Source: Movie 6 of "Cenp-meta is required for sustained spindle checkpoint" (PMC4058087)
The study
The authors examine mitosis in living neuroblasts of third-instar Drosophila larval brains that lack Cenp-meta, reported to be the fly homolog of the vertebrate kinetochore motor Cenp-E. They ask what its loss does to chromosome segregation and to the spindle assembly checkpoint, which delays anaphase while kinetochores are not correctly attached to microtubules.

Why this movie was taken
It is one of two examples of cenp-metaΔ (null) mutant cells, filmed for comparison with a wild-type cell. No drug treatment is mentioned. The only marker is GFP-Mad2, a checkpoint protein that can bind unattached kinetochores; the caption calls it green, but the file appears in greyscale. Single panel. Spinning disk confocal, 100× lens, 21°C; each frame is a maximum projection of seven z-planes 1 µm apart. Frames are 20 s apart for 14.7 min (45 frames). No clock or scale bar is visible in the frames supplied; pixel size is not given.

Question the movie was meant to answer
Where is Mad2 in a cell without Cenp-meta, and how do its location and brightness change, if at all, during mitosis?

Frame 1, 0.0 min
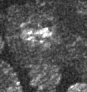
The large cell is a larval brain neuroblast, a stem cell, that has entered mitosis without Cenp-meta. Its duplicated chromosomes each carry paired kinetochores, which must attach to microtubules from opposite spindle poles. A kinetochore lacking proper attachment recruits Mad1–Mad2, which converts soluble Mad2 into a form that helps block Cdc20 and the APC/C, so cohesin and cyclin B persist and anaphase waits. In other cells, attachment strips Mad2 from kinetochores, partly by dynein carrying it along microtubules to the poles. Cenp-E-type motors help move chromosomes toward the equator and hold microtubule ends, so their loss could leave kinetochores signalling, or could weaken the signal itself. The movie tests which.

At the start, the checkpoint machinery is clearly being recruited: GFP-Mad2 is concentrated in many strong foci, merging into an irregular cluster mid-cell, with a few separate ones nearby. Several kinetochores are therefore probably unattached or incompletely attached, and the cell is most likely in prometaphase, though chromosomes and microtubules are unlabelled. Mad2 can therefore load without this motor. Fainter signal fills the surrounding cell, whereas smaller neighbours hold Mad2 in rounded, broadly filled regions, probably interphase nuclei. Whether the foci fade remains to be seen.

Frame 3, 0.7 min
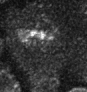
The checkpoint is probably still signalling: Mad2 remains concentrated at what are most likely kinetochores, while the chromosomes carrying them keep shifting. Within 40 s the foci regroup from a broad, loosely layered cluster into a narrower, uneven row, and the separate focus at one edge is no longer distinct by 0.3 min. Such fast rearrangement fits prometaphase chromosomes being pulled and pushed by microtubules, with dynein and polymer dynamics probably supplying force without Cenp-meta. The row could be early gathering toward an equator, but with no spindle label and so few frames, that is a guess.

The kinetochores show no sign of losing Mad2. The foci look dimmer only because the whole image is darker, neighbouring cells included; against this cell's own cytoplasm they stand out at least as strongly at 0.7 min as at the start. One neighbouring nucleus shows Mad2 along its rim, consistent with the Mad1–Mad2 docking at nuclear pores known from other interphase cells.

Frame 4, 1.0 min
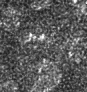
The checkpoint is probably still on, because at least a few kinetochores in the neuroblast keep Mad2 above the cell's background: two or three foci persist where the centre of the row was. The row's outer parts are no longer distinct, and the remaining foci stand out less from the cytoplasm. That is what attachment at some kinetochores would produce as it strips their Mad2. However, the rimmed nucleus of a neighbouring cell also disappears in the same 20 s and the whole field turns grainier, so a focus or sample shift with rescaled contrast explains the loss at least as well.

One focus now has a short, faint tail pointing away from the cluster. Dynein carrying Mad2 along kinetochore microtubules could draw out such a streak, but so could closely spaced kinetochores blurred together, and a single noisy frame cannot decide. Nothing here shows anaphase: the foci have not split into two separating groups.

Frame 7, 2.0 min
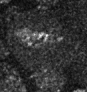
The checkpoint is still being fed by several kinetochores: by 1.3 min at least four or five strong Mad2 foci are back in the neuroblast, and the background is cleaner. Their abrupt loss at 1.0 min was therefore mostly a focus or noise effect, not Mad2 stripping, and the tail seen then deserves little weight.

The kinetochores then spread out. Foci toward one end of the row weaken into a diffuse patch, while those nearer the middle stay compact, and by 2.0 min a separate focus appears beyond the opposite end. Its chromosome may have moved outward or come into the imaged depth. Unequal fading could mean that some kinetochores are gaining microtubules while others remain unattached, as expected in asynchronous prometaphase; tilt out of focus could look the same. The patch may also include Mad2 in the spindle region, as reported in other fly cells, but the spindle is unlabelled. No coordinated two-way separation suggests anaphase.

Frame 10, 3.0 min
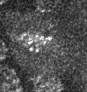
The checkpoint remains engaged. By 3.0 min the neuroblast shows roughly eight or more compact Mad2 foci, again probably kinetochores without full attachment. Foci are distinct once more within the end that had become a diffuse patch, so focus or tilt probably explains much of that earlier fading, and my suggestion that those kinetochores were gaining microtubules loses support.

The chromosomes are still moving independently. The outlying focus travels farther from the row and then to one side of it between 2.0 and 2.7 min, showing strong Mad2. By 3.0 min only a faint spot remains near its last position: its kinetochore may have shed Mad2 or left the imaged depth. Meanwhile, a weak focus on the same side of the row appears to move closer and brighten beside another. This could be an off-equator chromosome moving inward without Cenp-meta, but one such step is not congression. The foci still form one loose group, with no sign of anaphase.

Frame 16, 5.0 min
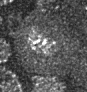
The neuroblast still has not satisfied its checkpoint. After five minutes several kinetochores hold strong Mad2, with no steady loss relative to the surrounding cytoplasm, so in this cell losing Cenp-meta has not abolished Mad2 retention.

What the chromosomes do not keep is a stable arrangement. The scattered foci draw into a narrow, partly two-tiered row by 4.0 min, but by 4.3 min foci again lie well off it, and by 5.0 min they form a shorter, irregular cluster with one separate focus to the side. Chromosomes may be approaching the equator without being held there, as expected if a Cenp-E-type motor helps secure attachments, although a spindle rotating within the projection could also open and close the row. This weakens my earlier idea that the row marked progress toward alignment.

Some foci become short bars, probably neighbouring kinetochores blurred together; Mad2 moving along microtubules is possible but unproven. No two groups separate, so anaphase has not visibly begun.

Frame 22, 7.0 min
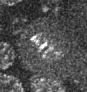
The neuroblast is still held before anaphase after seven minutes, with Mad2 strong on many kinetochores, but its chromosomes now look better organised. The foci re-form a row, and the row has turned: it lay at about 15° to its starting direction at 5.0 min and lies at 35–40° by 6.0 min, a tilt it then roughly keeps. The neighbouring cells do not turn with it, so the spindle carrying these chromosomes has probably rotated inside the cell.

From 5.7 min several foci lengthen into parallel bars lying across the row. If the row marks the equator, the bars point along the spindle axis, as sister kinetochores pulled toward opposite poles would, or as Mad2 leaving along kinetochore microtubules would. That shared direction makes chance blurring of neighbours, my earlier explanation, less likely, though sisters are not resolved and the spindle is unlabelled.

Mad2 is also becoming uneven between kinetochores: many foci are strong at 6.0 min, whereas by 7.0 min two bars dominate and others are weaker or diffuse. Some kinetochores may be attaching and shedding Mad2 while others keep signalling, but the total above the cytoplasm has not clearly fallen. No two groups separate.

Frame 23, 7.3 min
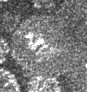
The neuroblast remains before anaphase, and its kinetochores have hardly rearranged in these 20 s. The whole field, neighbouring cells included, slides together, so the row's displacement is tissue or stage drift, not chromosome movement. Within the row the order holds: the two dominant Mad2 foci, a third, slimmer bar parallel to the middle one, and a weaker, diffuse patch at the far end. The foci look broader and partly joined because the image is brighter and their peaks are saturated, not because they gain Mad2. Measured against the cytoplasm, the area of strong Mad2 is about a fifth smaller than at 7.0 min, which may be the first shedding from the row.

The middle and third bars keep their shared slant through the drift, which makes noise an unlikely cause and modestly supports a common pull along a spindle axis, although stretched sister kinetochores and Mad2 leaving along microtubules still cannot be told apart. The first focus is now more irregular than bar-like, so the alignment is not uniform. Mad2 also stays uneven along the row, as expected if some kinetochores are better attached than others, though depth could contribute.

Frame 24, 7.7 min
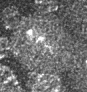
The neuroblast is still held before anaphase, but strong Mad2 is now confined to two kinetochores or small clusters. These two foci stay in place apart from the drift shared with neighbouring cells, and they become more compact as the Mad2 signal bridging them disappears. The third bar and the far-end patch give way to a thin, weak, kinked streak. Most kinetochores are therefore probably gaining attachments and shedding Mad2 while a few keep signalling; in other cells, even a few unattached kinetochores can delay anaphase. Against the cytoplasm, the area of strong Mad2 has fallen to about half its 7.0 min value, and the far end of the row loses more than the end that stays bright. Neighbouring nuclei keep the same sharpness, so general defocus does not explain this, although these chromosomes could still have tilted in depth and loss without attachment is not excluded.

The streak runs mostly along the row rather than across it, and the middle bar has shortened. This weakens my earlier case for bars stretched along a common spindle axis. No foci separate into two groups.

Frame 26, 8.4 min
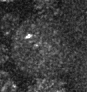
The checkpoint probably still has a source of inhibitory signal, now apparently reduced to one dominant kinetochore or tight cluster. At 8.0 min strong Mad2 still bridges the first focus toward the second, with a diffuse patch farther along the row. By 8.4 min the bridge is gone, the second focus is small, and the patch barely exceeds the cytoplasm, while the first still stands far above it. The whole field dims, so absolute loss cannot be judged, but the contrast within the cell favours more attachment and Mad2 shedding at most kinetochores. Some may simply have left the imaged depth, and earlier saturation could have hidden how unequal the foci already were.

The first focus lies along the row at 8.0 min and across it at 8.4 min. With the earlier streak also becoming a patch, this makes short-lived shapes poor evidence for a spindle axis or Mad2 transport. No paired groups separate, so anaphase is not visible.

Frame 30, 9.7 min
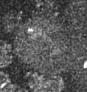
The checkpoint now appears to rely on one remaining strong source: a single kinetochore pair or tight cluster still loaded with Mad2, while the others have lost most of theirs. The decline was not smooth. At 8.7 min a curved chain of weaker Mad2 foci again runs from the dominant focus, so my 8.4 min reading of one near-exclusive source was premature. At 9.0 min only faint pieces of the chain are left, including a weak streak toward the far end of the former row; they are gone by 9.4 min and stay gone at 9.7 min. The loss has therefore run mainly from one end of the row, with the last strong Mad2 at the other end. Sequential attachment and Mad2 shedding would produce this, although kinetochores could still lie outside the imaged depth.

The survivor looks two-lobed from 9.0 min and changes orientation, which could be unresolved sisters or close neighbours on a chromosome still being turned. The haze beside it at 9.7 min may be residual kinetochore or spindle-region Mad2. A strong signal at the field's edge cannot be assigned to this neuroblast. Anaphase is not visible.

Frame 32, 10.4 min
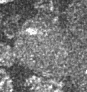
The checkpoint still has more than one strong source: by 10.0 min at least three Mad2 foci sit close together where the previous frame showed one compact focus beside a haze. My 9.7 min reading of a single remaining source was therefore premature, and the haze was probably partly blurred kinetochores.

These kinetochores may have lost microtubules and reloaded Mad2, as detached kinetochores do in other cells, and unstable attachment would fit the loss of a Cenp-E-type motor. However, the foci appear within 20 s, so chromosomes re-entering the imaged depth is at least as likely. The recovery is also small and local: all the foci lie at the end of the former row that kept its Mad2, the rest stays empty, and the area of strong Mad2 remains at roughly a quarter to a third of its 7.0 min value. The overall loss of kinetochore Mad2 therefore stands.

By 10.4 min the foci merge into one broad patch, either through chromosomes crowding or through blur and saturation. Small specks elsewhere in the neuroblast appear only in this grainy frame and cannot be called kinetochores. No two groups separate, so anaphase is not visible.

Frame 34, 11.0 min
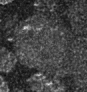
The checkpoint probably still has a source of signal in this neuroblast, because at 11.0 min one compact Mad2 focus stands clearly above the cytoplasm. At 10.7 min the broad patch resolves into at least two or three strong, short foci with weaker ones on either side. Several Mad2-bearing kinetochores were therefore probably crowded together, and the merging at 10.4 min did not reflect a single enlarged source.

By 11.0 min that cluster has given way to the one focus, a weaker patch a short distance away, and fainter spots beyond it. This looks like a loss, but the neighbouring nuclei and the cytoplasm are darker too, and against the cytoplasm the neuroblast's total strong Mad2 is no lower than at 10.7 min. The Mad2 has been regrouped rather than shed over these 20 s, probably by chromosomes moving or turning, or by a change in depth. The gap between focus and patch is not evidence of anaphase: they are unequal, and no matching sets of kinetochores move apart.

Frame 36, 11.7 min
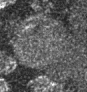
The neuroblast's checkpoint signal appears to be weakening, though at least one kinetochore or tight cluster still holds Mad2. At 11.4 min the surviving focus is drawn out obliquely, with weaker signal continuing along the same line. By 11.7 min it is a small bright point within a dimmer streak and stands much less above the cytoplasm. Unlike several earlier losses, this one comes as the cytoplasm and neighbouring nuclei brighten, so whole-field dimming cannot explain it. Attachment stripping Mad2 from the last signalling kinetochores would, but so would those kinetochores leaving the imaged depth, and earlier foci did return.

A second, fainter streak lies roughly parallel to the first, nearer the cell edge. Two separating chromosome sets could look like this, but so could Mad2 at the cell margin or in the spindle region. With unequal signals and no tracked separation, anaphase is not established.

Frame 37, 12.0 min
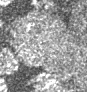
The checkpoint probably still has a weak source in this neuroblast, since one irregular Mad2 patch persists at 12.0 min where the surviving focus lay. It is broader and more upright than the 11.7 min streak, but the cytoplasm and neighbouring cells brighten sharply too, so this is no evidence that Mad2 has reloaded. The last signalling kinetochores have apparently not lost all their Mad2, which tempers my 11.7 min suggestion of a final decline.

The fainter parallel streak is no longer distinct from the cytoplasmic speckle. A separating chromosome set should have stayed recognisable or moved farther away, so that reading loses support, although the noise could hide a weak set. The many bright grains elsewhere in the cell appear throughout the field and cannot be called kinetochores. The cell shows no clear furrow, and anaphase is not established.

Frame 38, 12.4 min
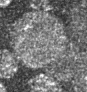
The checkpoint probably still has its one weak source in this neuroblast, because the Mad2 patch stays near its 12.0 min position and remains the strongest signal inside the cell. It survives while the cytoplasm and neighbouring nuclei dim, so it is more than a noise grain. At least one kinetochore or tight cluster has apparently kept some Mad2, and this cell still shows no complete loss. The patch turns from upright to oblique, perhaps through chromosome movement, though such shapes have proved short-lived.

Most of the bright grains in the cytoplasm have faded, which suggests they were noise rather than kinetochores. A diffuse oblique band lies nearer the cell edge, roughly parallel to the patch. It lies on the other side of the patch from the streak seen at 11.7 min, so it is not that streak returning, and it barely exceeds the grain of the cytoplasm; it cannot be called a separating chromosome set. The cell remains rounded, without a furrow, and anaphase is not established.

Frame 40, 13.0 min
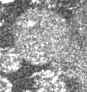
The neuroblast probably still has one weak checkpoint source, because the same Mad2 patch persists through both steps. It shrinks to a compact point in a faint halo at 12.7 min, then becomes broad and very bright at 13.0 min. The cytoplasm and neighbouring nuclei brighten strongly in that last step too, and the patch may be saturated, so this does not show Mad2 reloading. It does argue against the kinetochore or cluster having lost all its Mad2.

At 12.7 min a second Mad2 spot, about as bright as the patch, stands near the opposite side of the cell. It could be a distant chromosome or Mad2 near a spindle pole, where Mad2 gathers in other cells after leaving kinetochores. By 13.0 min only scattered specks stand out there, so it is not a tracked partner set moving away. The diffuse band near the cell edge is no longer distinct, which again weakens its reading as separating chromosomes. No furrow appears, and anaphase is not established.

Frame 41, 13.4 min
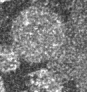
The neuroblast probably still has its weak checkpoint source, but its Mad2 now stands only modestly above the cytoplasm. The patch has shrunk to a small, uneven focus, and its displacement is mostly the drift it shares with the cell outline and neighbouring nuclei. Because those nuclei and the cytoplasm dim in the same 20 s, the change cannot be read as Mad2 stripping; it does confirm that the patch's breadth at 13.0 min was largely brightness and saturation, not reloading. At least one kinetochore or tight cluster has probably kept some Mad2, though far less conspicuously than the many strong foci of the first minutes.

A smaller spot near the opposite cell margin may match a speck present at 13.0 min once drift is allowed for. It could be a distant kinetochore or Mad2 near a spindle pole, but other specks are almost as bright, so neither is established. The cell stays rounded, without a furrow or two separating groups, so anaphase is not visible.

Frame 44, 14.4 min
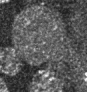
The neuroblast's checkpoint source is now very weak, with Mad2 only just above the cytoplasm. At 13.7 min the last focus gives way to a faint patch, and at 14.0 min a loose group of weak spots lies there, while neighbouring nuclei still hold strong Mad2. The change is small, because the patch has been faint since 11.7 min. It does not vanish: by 14.4 min a small patch, still the strongest spot in the cell by a narrow margin, stands at the same place, so one kinetochore or tight cluster may still hold a little Mad2. A small oblique spot across the cell, near the same margin as the spot at 12.7 min, has only a doubtful trace at 14.0 min; it could be another kinetochore or Mad2 near a spindle pole.

Attachment could have stripped the rest of the Mad2, but without Cenp-meta kinetochores might also fail to retain it while poorly attached. With chromosomes and microtubules unlabelled, these cannot be separated. The cell narrows toward its lower end, and by 14.4 min it is about 5% longer than at 13.4–14.0 min. This is too little to call anaphase elongation: there is no clear furrow and chromosome separation cannot be seen.

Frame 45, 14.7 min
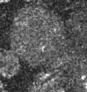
The neuroblast's checkpoint source remains very weak or absent: the strong Mad2 cluster has not returned, and the dim patch left in its place has spread into a haze barely above the cytoplasm. Across the cell, the small oblique Mad2 spot probably persists as a compact point, and a short hooked spot now stands out nearer the narrowed end. Either could be a kinetochore still holding some Mad2, or Mad2 in the spindle region, but the hook cannot be traced from the previous frame's specks. The cell has not lengthened further and has no furrow, so nothing supports anaphase elongation.

Overall, this cell loaded Mad2 strongly without Cenp-meta and kept it on many kinetochores for about seven minutes. Most foci then faded between 7.0 and 9.4 min, largely from one end of the row toward the other, and the last bright ones by 11.7 min. Attachment probably removed much of that Mad2, though poor retention is possible. Mitosis is clearly prolonged: after at least 14.7 min there is no anaphase, whereas wild-type neuroblasts take about 9 min from nuclear envelope breakdown to anaphase (PMC5155540). The movie ends too early to show whether the checkpoint was properly satisfied.

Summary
The spindle assembly checkpoint works through kinetochores: those lacking proper microtubule attachment load Mad1–Mad2, which helps inhibit APC/C-Cdc20 and delays anaphase. In other cells, attachment strips this Mad2. Here a neuroblast lacking Cenp-meta is already in probable prometaphase at 0.0 min, with strong GFP-Mad2 on many foci, most likely kinetochores. Their chromosomes keep moving: the foci form rows, scatter by 3.0 min, draw together at 4.0 min and are irregular again at 5.0 min. Between 5.0 and 6.0 min the row re-forms at a new angle, turned by 20° or more while neighbouring cells stay put, so the spindle has probably rotated. Mad2 stays strong on many foci until 7.0 min. It then falls, mainly from one end of the row toward the other: strong Mad2 covers about half its former area by 7.7 min and under a third by 8.4 min. A small cluster at the other end stays bright, with a partial rebound at 10.0 min, until about 11.0 min. From 11.7 min only a faint patch remains, traceable to 14.4 min. No anaphase or furrow is visible.

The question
The movie answers much of it. Without Cenp-meta, Mad2 still concentrates strongly at probable kinetochores, so this motor is not needed for loading Mad2 or for keeping it there for at least seven minutes. Mad2 then declines in two main steps, 7.0–9.4 min and 11.0–11.7 min. Image brightness fluctuates, but the decline holds when foci are compared with the cell's own cytoplasm, and neighbouring nuclei stay sharp. Small, brief reversals could be depth changes. In the paper's wild-type movie the foci appear, decline and are gone within about 7 min; this mutant cell keeps them longer even though filming began with Mad2 already loaded. It has also been in mitosis for at least 14.7 min without anaphase, against about 9 min from nuclear envelope breakdown to anaphase in wild type (PMC5155540). A working, prolonged checkpoint is the simplest reading. The movie cannot show whether Mad2 left attached kinetochores or was lost from unattached ones, and one cell per genotype is not a measured difference.

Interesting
Mad2 loss is unequal: the foci at one end of the row stay strong minutes after those at the other have faded (7.7–11.0 min). A few chromosomes may be slow to attach without this motor. High confidence in the inequality, low in the cause. Imaging a kinetochore marker such as Cid with GFP-Mad2 and tubulin, in deeper stacks, would test it.

The foci approach a row, lose it (3.0–5.0 min) and regain it at a new angle (5.7 min). Chromosomes may reach the equator without being held there, or the turning spindle may open and close the row in projection. Good confidence in the turn, low in whether alignment was lost. Tracking labelled chromosomes and spindle poles in three dimensions, with wild-type controls, would separate these.

Conspicuous Mad2 is gone by 11.7 min, yet no anaphase is visible three minutes later. In wild-type neuroblasts anaphase follows Mad2 loss by about 1.8 min on average (PMC4660220). The faint patch that persists may still signal, Mad2 may be failing to stay on poorly attached kinetochores, or cyclin B destruction may be slow. Low confidence in any one. Longer filming with labelled chromosomes and cyclin B would show when APC/C activates; removing microtubules with colchicine would test whether mutant kinetochores can retain Mad2 when attachment is impossible.

